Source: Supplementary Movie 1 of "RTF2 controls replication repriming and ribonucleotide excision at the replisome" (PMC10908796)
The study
The authors delete the Rtf2 gene in mouse embryonic fibroblasts (MEFs) by infecting conditional cells with a retrovirus carrying Cre recombinase, and test what RTF2 does in DNA replication, cell growth and cell division.

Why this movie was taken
It is one of three live-imaging movies used to follow nuclei and chromosomes in living cells. The cells carry a retrovirally delivered GFP-tagged histone H2B, which labels chromatin, shown here in greyscale as a single panel. The methods say cells were infected with Cre, seeded in glass-bottom dishes and imaged every 10 min on an Olympus CellVoyager. It is not stated whether this field shows RTF2-deficient or control cells, or whether the MEFs are primary or immortalised. There is no printed clock or scale bar; whether every movie frame is one 10 min step is not stated. The file has 36 frames.

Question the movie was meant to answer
Does any cell in the field enter mitosis, and if so, how do its chromosomes behave and what nuclei result?

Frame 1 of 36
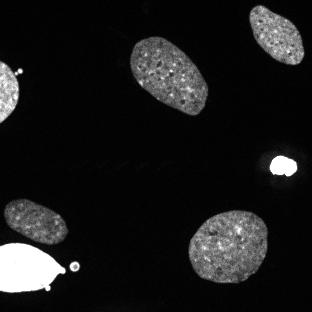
These are mouse embryonic fibroblasts seen only through their chromatin, because GFP-tagged histone H2B is built into nucleosomes. In a normal cycle, the replisome, of which RTF2 is part, copies the DNA in S phase. The chromosomes then condense, the nuclear envelope breaks down, the spindle aligns and separates sister chromatids, and each set is enclosed in a daughter nucleus. Incompletely replicated or tangled DNA can disturb that separation, so the experiment asks whether cells enter mitosis and what nuclei they produce. Whether these cells lack RTF2 is not stated.

Most cells are now in interphase: their nuclei are smooth-edged, with decondensed chromatin, bright foci that are probably chromocentres (clustered pericentromeric heterochromatin) and dark gaps where nucleoli probably exclude DNA. The big round nucleus in the close-up may carry replicated or extra DNA, but area alone cannot show that, since flattening also enlarges a nucleus. Above it, one cell's chromatin is packed into a small, lobed mass, either mitotic chromosomes or a dying, pyknotic nucleus; saturation hides the detail that would decide. Small H2B-positive bodies beside two nuclei resemble micronuclei or nuclear blebs, hinting at earlier segregation errors or nuclear damage. Brightness differs greatly between nuclei, probably reflecting variable retroviral expression more than DNA content.

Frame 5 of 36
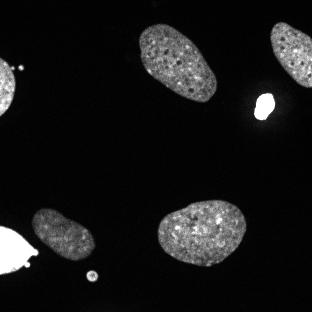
No interphase cell has entered mitosis: chromocentre-like foci and nucleolar gaps persist inside intact nuclear outlines. The fibroblasts are instead moving, carrying their nuclei in different directions, so this is not simple stage drift. The large nucleus elongates and gains a shallow indentation as it travels, probably because actomyosin and microtubule forces deform it; its chromatin does not condense.

The compact chromatin mass turns through roughly a quarter turn and travels most of a nuclear length. Its two lobes never part, so the brief waist is not anaphase. Rotation would suit a metaphase plate, but this much travel with no progression leans toward a pyknotic nucleus in a loosely attached dying cell, without settling it.

As the brightest nucleus withdraws, it keeps the nub at its tip, while the small body beside it stands clear of the nucleus at frames 3 and 4 and touches it again by frame 5. That suits a separate fragment or micronucleus held in the same cell better than a fixed bleb. The ring-like body moves the other way, roughly with the dim nucleus, which leaves its owner open: it could be a micronucleus in a cytoplasmic extension of the bright cell, or a fragment in or on its neighbour.

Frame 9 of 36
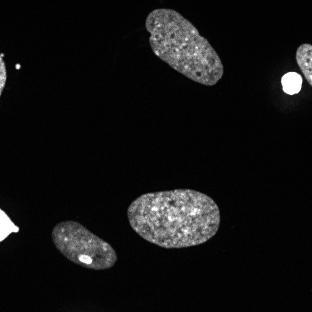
The large nucleus may be starting to prepare for mitosis. Its chromatin has become coarser and more mottled, most clearly in the latest frame, and its indentation has smoothed out. This fits the first condensation of late G2 or early prophase, when condensin begins compacting chromosomes inside an intact envelope. The nuclear outline persists and no separate chromosomes are visible, so a change in focus or flattening could still explain it.

The upper nucleus keeps its interphase texture while notches form on opposite sides near one end, probably because cytoskeletal forces pinch it; this is not division.

The compact chromatin tumbles, briefly overlaps its neighbour and then appears round, without its lobes separating. Its back-and-forth drift further favours a pyknotic, loosely attached dying cell over a metaphase plate.

The ring-like body no longer simply accompanies the dim nucleus: it elongates, approaches and then overlaps it. It probably lies above or below the nucleus, perhaps as an engulfed fragment, since overlap cannot show entry or fusion.

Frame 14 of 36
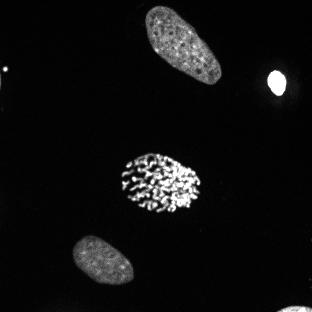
The large cell has entered mitosis, confirming that the earlier mottling was early condensation. Its chromatin coarsens gradually, becomes threads within a still-smooth outline at frame 13, then resolves into short, bright chromosomes by frame 14. CDK1-cyclin B and condensin probably drive this compaction, which packs H2B more densely and makes long DNA movable. The smooth boundary has given way to protruding chromosome ends, so the nuclear envelope has probably broken down between these frames, beginning prometaphase; no envelope marker proves it. Chromosomes are crowded on one side and looser on the other, perhaps from early spindle pulling. They look numerous, which could fit extra ploidy, but overlap prevents a count. Entry shows that the G2 checkpoint let the cell through, not that replication was complete.

The upper nucleus loses its notches, supporting reversible mechanical deformation. The compact mass still wanders and changes shape without dividing, strengthening the case for pyknosis. The ring-like body slides across the dim nucleus toward the saturated one at frame 10 and is gone from there at frame 11, when a ring of similar size, with the same dim centre, sits against the saturated nucleus's tip before that nucleus leaves the field. It is probably the same body, drawn back through a cytoplasmic extension lying over its neighbour. That favours a micronucleus of the saturated cell over engulfment, though the jump is too large to be certain.

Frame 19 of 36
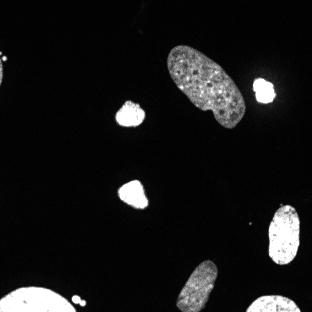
The large cell has completed a bipolar chromosome segregation and its daughters are now in telophase. At frame 15 its chromosomes are gathering in an uneven cluster with one small outlier. By frame 16 they form a narrow plate, as opposing kinetochore microtubules align them, and the outlier is no longer separate. At frame 17 two similar sets face each other, so separase has probably cut cohesin after the spindle checkpoint was satisfied. The sets move further apart, then swell and round up by frame 19, with dark specks suggesting early decondensation and probable nuclear envelope reassembly.

The quick passage from plate to separation argues against a prolonged checkpoint arrest. No lagging chromosome or chromatin bridge is visible, although histone-poor ultrafine bridges would escape H2B. Cytokinesis cannot be judged without a membrane marker.

The compact mass becomes knobbly but never segregates, further favouring death. The upper nucleus is indented again, and its interphase texture persists.

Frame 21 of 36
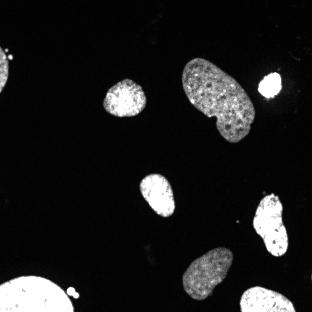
The two daughter cells are leaving mitosis and rebuilding interphase nuclei. Each nucleus grows steadily over these frames, and its solid H2B signal opens into a speckled texture inside a smooth, rounded outline. Falling CDK1 activity and phosphatases probably let the chromosomes decondense, while a re-formed envelope with working pores imports protein and swells the nucleus; cell respreading would flatten and widen it too. The upper daughter looks dimmer and more open than its sister, perhaps because it flattens sooner or lies differently in focus, so this need not mean unequal DNA. The nuclei end up similar in area, each single, with no visible micronucleus or bridge, supporting a broadly even division. They also move apart, probably as the daughters spread and migrate.

The bright nucleus beside them bends and gains a waist, and the upper nucleus shows a second, opposite notch; both keep interphase texture, so this is deformation rather than division. The compact mass neither divides nor decondenses, unlike the daughters, again favouring pyknosis.

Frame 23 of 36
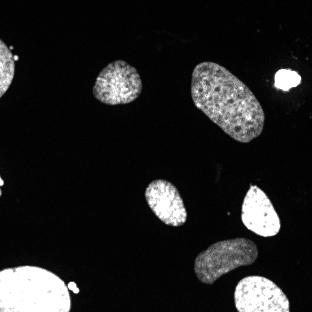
The two daughters continue into early G1, with their chromatin still loosening. Both nuclei enlarge while their H2B signal dims and breaks into finer speckles with dark gaps, as expected if much the same histone is spread through a larger or flatter nucleus. The lower daughter now opens up like its sister but stays smaller and brighter; a lag in flattening or decondensation could explain this, and saturation and a single focal plane prevent a comparison of DNA content. They keep separating, and each remains a single, smooth nucleus without a visible micronucleus.

The neighbours show how elastic interphase nuclei are. The upper nucleus loses its deep notch by frame 23 and the bright one loses its waist, becoming a teardrop with a pointed, nubbed end, so neither constriction was division. Meanwhile the dim nucleus bends into a bean with faint internal streaks, perhaps envelope folds, probably under cytoskeletal load.

Small H2B bodies stay beside the two nuclei at the field's edge as those nuclei move, favouring micronuclei or blebs of the same cells; they predate this division.

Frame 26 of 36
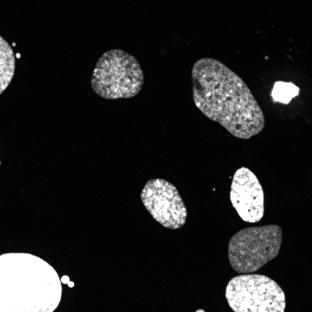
The two daughters remain in early G1, and their nuclear growth is slowing but has not stopped. Both gain about a fifth in area over these three frames, less per frame than before, while the lower one gains brighter foci separated by clearer dark gaps, probably as pericentromeric heterochromatin regroups into chromocentres and nucleoli re-form; flattening into focus could sharpen the same pattern. Neither shows a micronucleus or returns toward its sister.

The dim nucleus relaxes from a bean into a broad, blunt-cornered shape by frame 25, and its internal streaks fade. This supports the idea that they were envelope folds, smoothed as cytoskeletal load shifted. The bright nucleus loses its pointed tip and becomes a slimmer ellipse as its cell migrates, while the upper nucleus becomes indented again on one side. All keep interphase texture.

Two faint specks travel with the bright nucleus, so they probably lie in its cytoplasm as small chromatin fragments, though H2B cannot show whether an envelope surrounds them. The compact mass still changes outline without dividing.

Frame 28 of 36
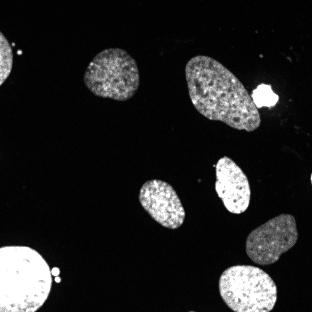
The daughters remain in early G1, and the change after mitosis has nearly levelled off. The upper daughter spreads less than a tenth wider and flattens along its lower edge, while the lower one stops enlarging and keeps its foci and dark gaps; their separation hardly changes, so moving apart has paused too. Both stay single, so no late micronucleus has appeared.

The bright nucleus travels away from the dim nucleus, and both faint specks shift by almost the same distance and direction. This strengthens the view that they are fragments in its cytoplasm. Shallow notches form along the side facing the specks while the dim nucleus indents again, probably from cytoskeletal load during migration. The paired bodies also follow the saturated nucleus at the field's edge but change their angle to each other, suggesting they are only loosely held.

The compact mass drifts against the upper nucleus, still lobed and undivided. That nucleus looks slightly coarser, but its outline and nucleolar gaps persist, so focus is as likely as early condensation.

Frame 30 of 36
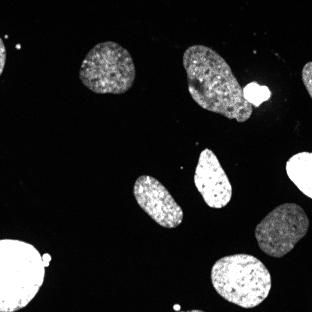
The two daughters remain in early G1, and what changes now is their shape rather than their chromatin. The lower one elongates and narrows, probably as its cell polarises and perinuclear actin squeezes it; the upper one stays broad and round. Both remain single, with foci and dark gaps intact.

The upper nucleus narrows toward one end and becomes concave where the compact mass abuts it, perhaps pressed by that cell. A dark cleft deepens on its opposite side, probably an envelope fold or nucleolus. Its chromatin does not progress to threads, weakening the hint of early condensation.

The bright nucleus loses its notches and regains a tapered end. Its specks lie ahead of it in the direction of travel, but one moves further from the nucleus, so they are not rigidly attached. The saturated nucleus's paired bodies now touch its edge, though fusion cannot be shown. The left-edge nucleus withdraws from its bodies, making attached blebs less likely. Another saturated nucleus enters quickly, then slows.

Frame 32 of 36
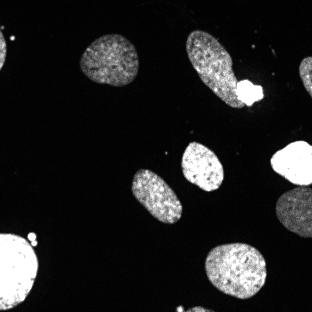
The two daughters hold their early G1 state about as long after division as this field allows us to follow, each still a single nucleus with no micronucleus. The upper one widens slightly and dims, the lower one stays elongated with its foci intact. No other cell enters mitosis.

Migration dominates now. A saturated nucleus advances as the dim one moves the opposite way, until they nearly touch; the saturated one is notched at frame 31, then tapered, probably from passing cytoskeletal load. The bright nucleus broadens from teardrop to oval while its specks still travel ahead of it, as expected for cytoplasmic fragments. Many objects share a small upward shift, perhaps stage drift.

The upper nucleus slims beside the compact mass and its dark cleft fades, favouring an envelope fold or focus change over a nucleolus. The paired bodies separate again from their nucleus, so their contact was not fusion. The left-edge bodies close the gap to theirs, so its withdrawal was temporary, leaving micronuclei in the same cell plausible.

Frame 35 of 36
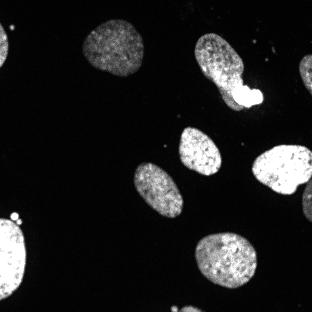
The two daughters are still in early G1, so over these frames the field shows nuclear mechanics, not cell-cycle progress. Each daughter remains a single nucleus without a micronucleus. The upper one spreads a little and is now clearly the larger, by roughly a third in area. Both look dimmer and softer at frame 35, but so do most of their neighbours, so this is a focus or illumination change rather than a change in chromatin.

The upper nucleus deforms most strongly. As the compact mass lengthens and overlaps its end, a waist forms, with a bright patch above it and a dim tail beyond. The patch is probably folded or overlapping chromatin, though blur from the mass could add to it. No chromosomes condense, so this is not division.

The saturated nucleus pushes forward and widens; its dark gaps show mainly at frame 35, when the general dimming lifts the saturation. It indents where it meets the dim nucleus, which is mostly out of the field by then, suggesting the crowded cells mould each other's nuclei.

The paired bodies withdraw with the edge nucleus, further favouring fragments or micronuclei held in the same cell.

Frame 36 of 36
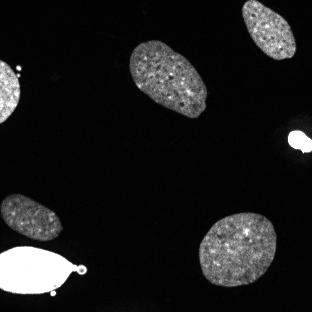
The biology does not continue into this frame, which most likely shows the scene just before the first note, as the film restarts. Every nucleus changes place and shape at once. A single large round nucleus is back with the lobed mass above it, and the two daughters are absent. They have not fused, and the upper nucleus's deep waist has not healed in one step. The interphase nuclei are each displaced from their places in the first frame by about one step, against the direction they then travel, so this view probably precedes it. The last real state is therefore frame 35: two single early G1 nuclei.

This earlier view adds one clue. The saturated nucleus tapers to a point that seems to meet the ring-like body, so that body may have been a bud or tethered micronucleus that then broke free, which fits a similar ring lying against the same tip at frame 11. In cultured tumour cells, interphase nuclei can bud off micronuclei on thin chromatin stalks (PMC3206950), but saturation here can make a gap look like a neck.

The field thus answers its question with one observed division: condensation, alignment, two-way segregation and two nuclei without visible bridges or micronuclei. With genotype unstated, one division cannot show what RTF2 does.

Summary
H2B-GFP in nucleosomes makes chromatin the readout of the cell cycle in these fibroblasts. One large cell is in interphase at frame 1, and its chromatin coarsens from about frame 9, forms threads by frame 13 and resolves into chromosomes at frame 14. Condensin and CDK1 probably drive this, with envelope breakdown near frame 14. Chromosomes gather at frame 15, form a plate at frame 16, and are segregated into two sets at frame 17, probably after separase cuts cohesin. The sets round up by frame 19, then enlarge and decondense into two early G1 nuclei, followed to frame 35; growth has nearly levelled off by frame 28. If frames are 10 min apart, individualised chromosomes to segregation takes about 30 min and G1 is followed for roughly 2.5 to 3 h. The other nuclei migrate and deform reversibly in interphase, while a compact mass, probably a dying cell, never divides. Frame 36 returns to the opening scene, and most likely shows the step just before frame 1.

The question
Yes, one cell enters mitosis. Its chromosomes condense (frames 9 to 14), align (15 to 16), including one small outlier that rejoins the group, and separate into two sets (17). Two single nuclei result (19 to 35), with no visible bridge, lagging chromosome or micronucleus. They are similar in area at first (about 1.1 to 1 at frame 21), but the upper one spreads to about 1.3 to 1.4 times its sister; saturation and one focal plane prevent reading this as unequal DNA. The paper's supplement calls this a normal mitosis, and its companion film of a failed one shows bridges and stray chromosomes plainly with the same label, so defects of that size would have been seen here. The movie does not show cytokinesis, since membranes are unlabelled, and sparse sampling could miss brief lagging or histone-poor ultrafine bridges. It only partly serves the study: with genotype unstated, one division cannot show whether RTF2 loss permits or alters mitosis, and normal-looking segregation does not prove replication was complete.

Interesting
1. The saturated nucleus may release and then recover a chromatin body. A ring-like body seems to meet its tapered tip in frame 36, is separate in frame 1, crosses over a neighbouring nucleus by frames 8 to 10, and a matching ring lies against the tip again at frame 11. A micronucleus moving within one cell's cytoplasm explains this better than transfer to the neighbour. Confidence is moderate for a mobile micronucleus, low for budding from the nucleus, although stalked interphase budding is described in cultured tumour cells (PMC3206950). Test with lamin and membrane markers, z-stacks and cGAS staining.

2. The mother nucleus is large and frame 14 shows many chromosome bodies, perhaps more than the 40 of a diploid mouse cell. It could be tetraploid, a state MEFs reach on the way to immortality (PMC3155552), yet it divides in a bipolar way. Confidence is low because chromosomes overlap. Test with metaphase spreads, DNA content and centrosome counts.

3. The upper nucleus repeatedly notches and recovers, then forms a waist where the compact mass overlaps it (frames 30 to 35). Contact or cytoskeletal force may deform a soft lamina. Confidence is high for deformation, low for cause. Test with lamin A/C and actin imaging and myosin inhibition.

